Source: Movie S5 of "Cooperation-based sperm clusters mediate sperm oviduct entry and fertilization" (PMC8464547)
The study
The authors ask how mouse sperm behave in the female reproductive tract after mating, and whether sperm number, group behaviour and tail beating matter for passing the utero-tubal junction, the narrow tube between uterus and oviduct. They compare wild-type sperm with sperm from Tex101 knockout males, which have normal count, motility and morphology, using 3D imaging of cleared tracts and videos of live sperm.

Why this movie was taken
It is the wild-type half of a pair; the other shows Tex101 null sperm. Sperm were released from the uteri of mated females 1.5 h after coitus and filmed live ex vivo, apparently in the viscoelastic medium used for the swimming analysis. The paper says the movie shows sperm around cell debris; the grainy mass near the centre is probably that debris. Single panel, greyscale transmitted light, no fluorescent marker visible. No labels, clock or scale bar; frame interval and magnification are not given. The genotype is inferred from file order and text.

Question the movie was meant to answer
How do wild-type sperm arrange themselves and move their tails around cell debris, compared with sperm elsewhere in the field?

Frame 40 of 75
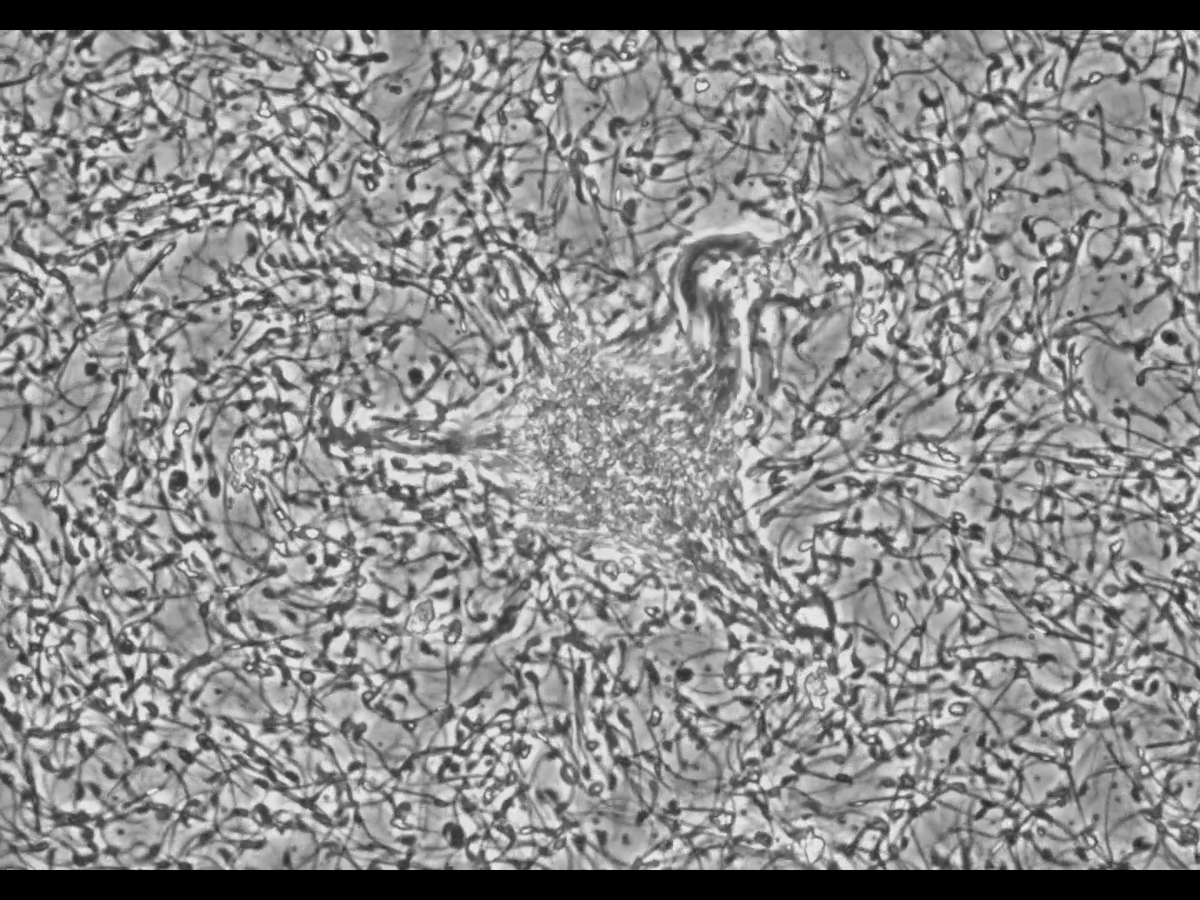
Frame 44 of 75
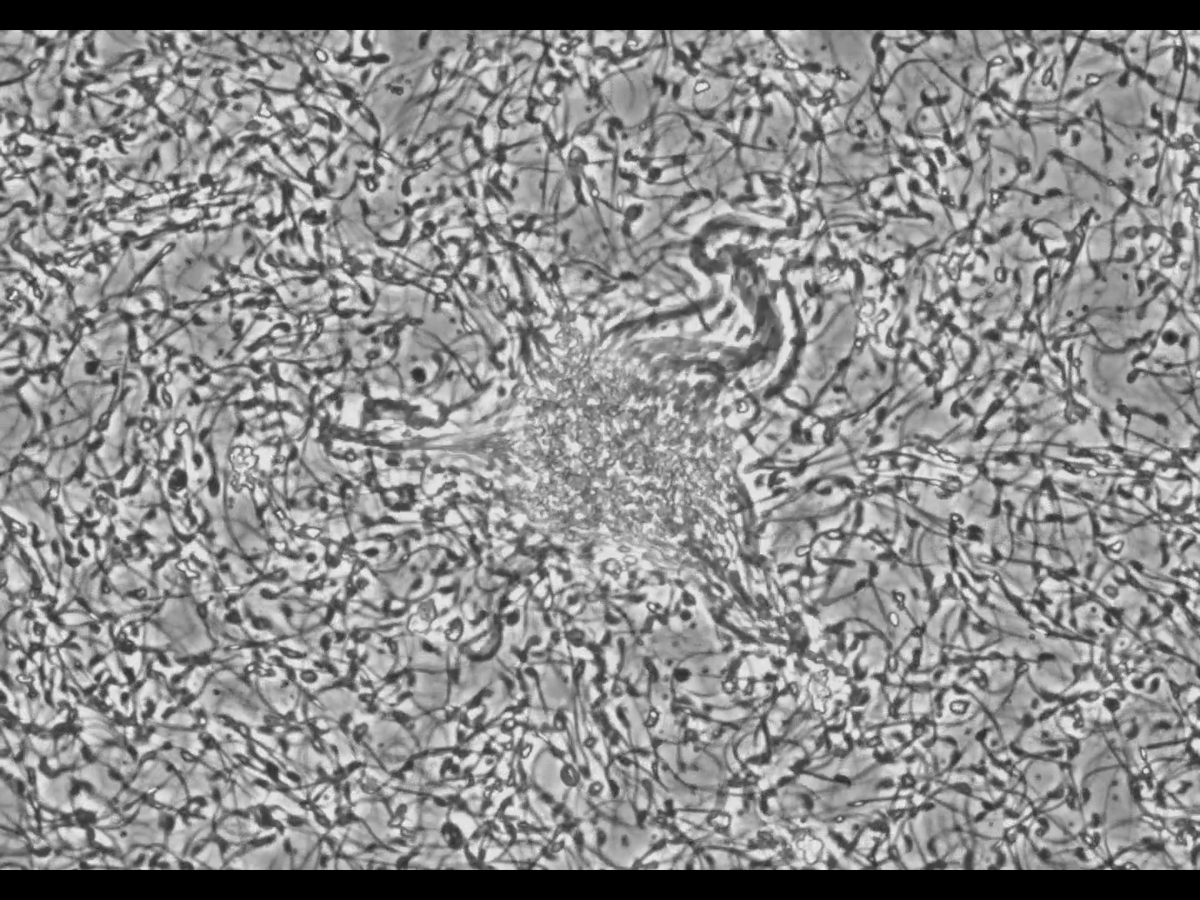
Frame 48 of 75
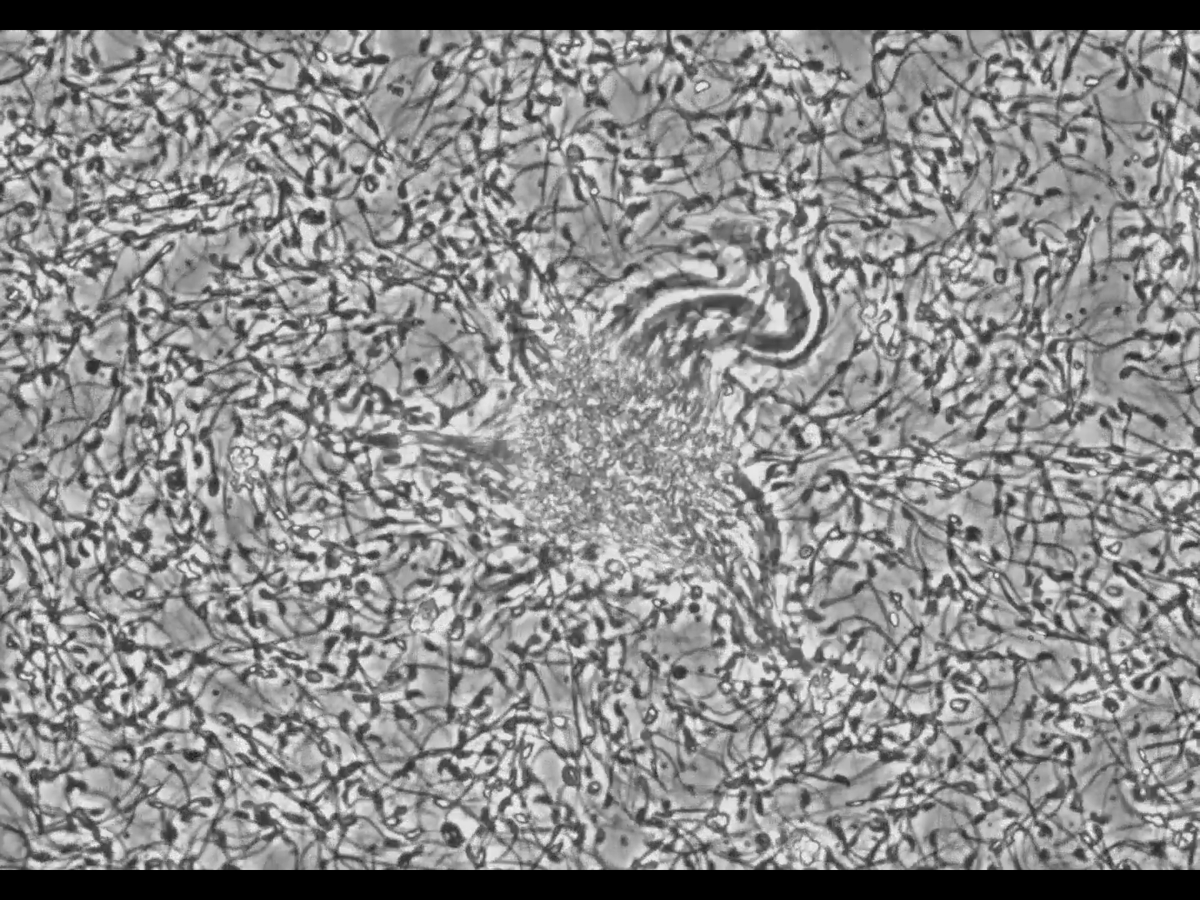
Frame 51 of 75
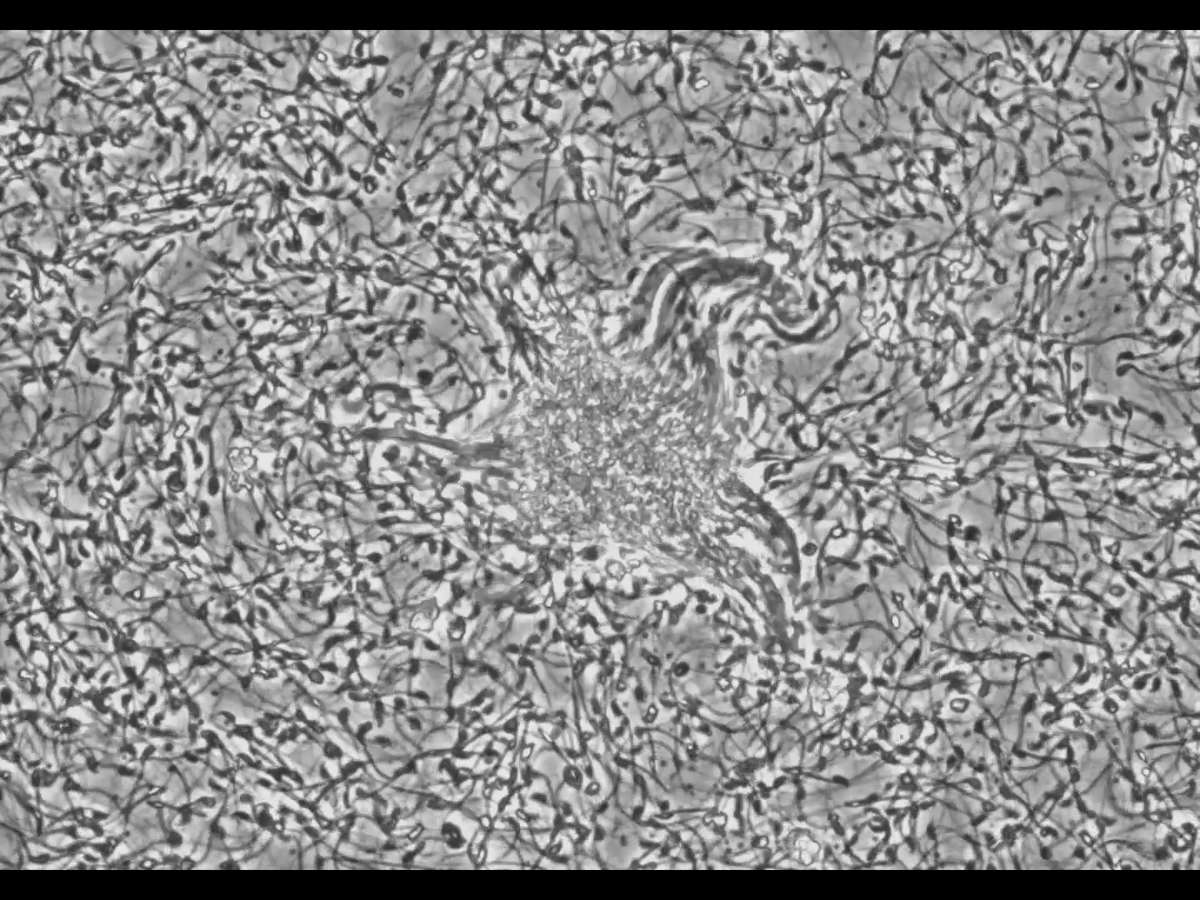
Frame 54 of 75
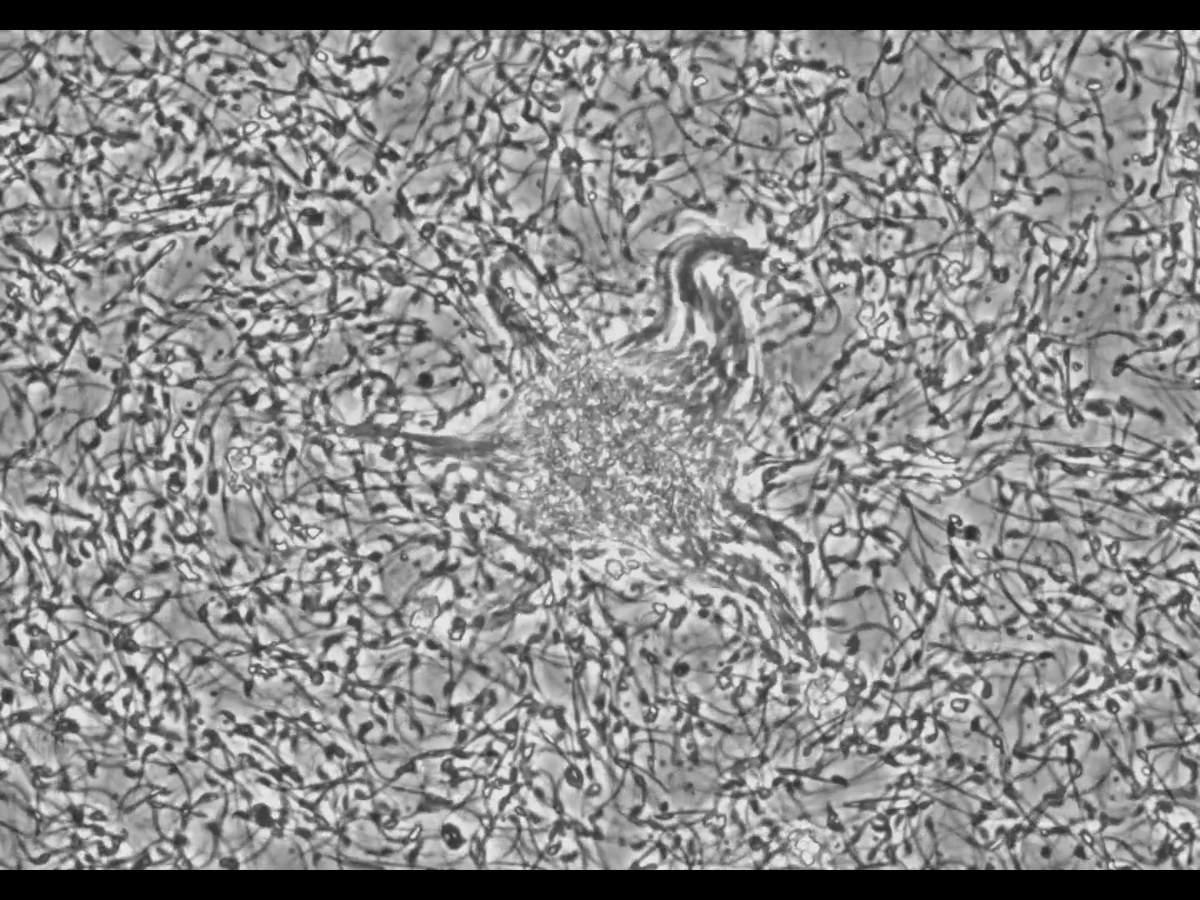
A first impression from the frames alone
Tails with staggered bases bend together at the same place in space, so probably at different points along their own lengths. Seen: near frames 41-45 and 67-73, strands leave the mass at separate points with a clear gap between them, yet converge into the same hook or crescent farther out. Inference: if these tails have similar lengths and their heads lie near the visible bases, the shared bend sits at different distances from each head. Their axonemes would then be at different internal phases, with the bend position set by contact or crowding rather than by simple head-to-tail timing. This differs from ordinary in-phase beating of tails with aligned heads.

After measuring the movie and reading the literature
Sperm tails beat together despite spread-out bases
In one clump of mouse sperm, tails that leave the clump at well-separated points beat as one bundle: bends run from base to tip, the main bends of left and right tails lie side by side rather than at one spot, and tails were seen to share a single hook, nearer their tips, in two of seven traced frames.

The deciding test, distance from each head to the bend on single tails, cannot be run here: heads are hidden in the debris, tails cannot be followed singly, and there is no scale.

Wild-type mouse sperm gathered on debris beat as a large flexing bundle. The first reader saw tails leave the debris at different points yet bend together, and inferred that each bends at a different point along its own length.

The gathering is real. Strands leave roots roughly 105-135 px apart, with gaps between them, and meet farther out. The bundle beats every 14 frames, well above background, after dropped and repeated frames were corrected.

The single shared bend holds only in part. In 2 of 7 traced frames (67, 69) strands run into one distal hook, at unequal traced distances from their visible roots. But in 7 of 7 the main convex-right bends of the left and right strands lie 54-95 px apart, and bends travel from root to tip at about 19 px per frame rather than staying put.

Do the roots rock together? Pooled, they do over the first 81 px of edge, within 0.6 of 14 frames; the right corner trails by about 1.8 frames, in 4 of 5 cycles. In the fifth cycle the left reference root lost its rhythm. Corner correlations are weak (0.44-0.52) and single-cycle lags scatter. A wave fixed in space predicts 5.6-6.8 frames along the edge, or 2.7-3.3 if only the offset along the tails counts; timing purely by distance from the root predicts none. The result lies between.

Other results count against a simple equal-distance rule: the right strand's traced distance to the bend is shorter than the left's in four frames, longer in two and mixed in one. An uncertain right base could produce this.

So 'all tails bend at one place' fails; a weaker reading, that crowding draws the distal tails into register, is neither shown nor excluded. Ordinary tip-ward waves in a nearly in-phase bundle remain the likeliest account, with cause untested.

The Tex101-null movie shows no such bundle, from one field with uneven frame timing. Two of the four wild-type bundles tested were periodic above background. The paper states that the tails wave synchronously and pictures this bundle in Fig 2M, without phase or root position. A later study reports synchronised mouse sperm in the live uterus. What is left is a modest, single-bundle refinement.

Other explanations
(a) First reader's idea: bends locked in space, tails at different internal phases, position set by contact or crowding (about 25%, mostly in a weak form confined to the distal hook). For: shared hook in 2 of 7 traced frames at unequal arcs; unequal arcs to the proximal bend; corner lag in 4 of 5 cycles. Against: proximal bends are apart in 7 of 7; the hook is a travelling bend; roots mostly near in step.
(b) Heads aligned deeper in the mass, so visible bases mislead and true arcs are equal (about 10%). For: the right root enters the mass with no visible end, and arc differences change sign as an uncertain base would give. Against: nothing direct; heads unseen.
(c) Different strands overlapping in projection or merged by blur, so the 'shared hook' belongs to one subset (about 10% as the main account). For: in frame 71 hook and R crescent are separate dark bands. Against: in 67 L and M visibly run into one band.
Noise or codec artefact rejected as the source of the beat: periodicity is above background.

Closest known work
Nearest opened: PMC8464547 (source, read whole): same bundle, reports synchrony. PMC11584178 (opened, keyword passages): mouse sperm cluster in one direction in the live uterus and beat in synchrony at the utero-tubal junction; same phenomenon in tissue, with principal tail pieces not visible; the passages read give no root-spacing or phase-lag analysis. What is left as new: only a rough measurement, in one bundle, of root phase and bend position across spread-out roots.
Abstracts only, not opened: PMC4113993, hydrodynamic synchrony of Volvox flagella at close spacing; PMC4528573, phase gradients with phase defects in Volvox; PMC13031697, flagellar synchronization in sperm bundles, staggered bases not mentioned. Recalled, not tested: synchrony between bull sperm flagella; a check did not find it.

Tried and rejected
Per-pixel harmonic fraction alone was not informative (median 0.14). Large-window root orientation gave inconsistent phases because the principal axis differed between windows; replaced by small windows on cos(2*angle). Automatic curvature peaks included small spurious wiggles, so bends were matched between strands by eye. Lags at the +/-8 search limit were discarded. 'One fixed bend in space' as a full account rejected: apices apart in 7 of 7 traced frames and bends travel. 'Equal distance from the base' as a full account is also not supported: arcs differ in both signs. Eight searches found no staggered-root measurement, but they cover titles and abstracts of open papers only.

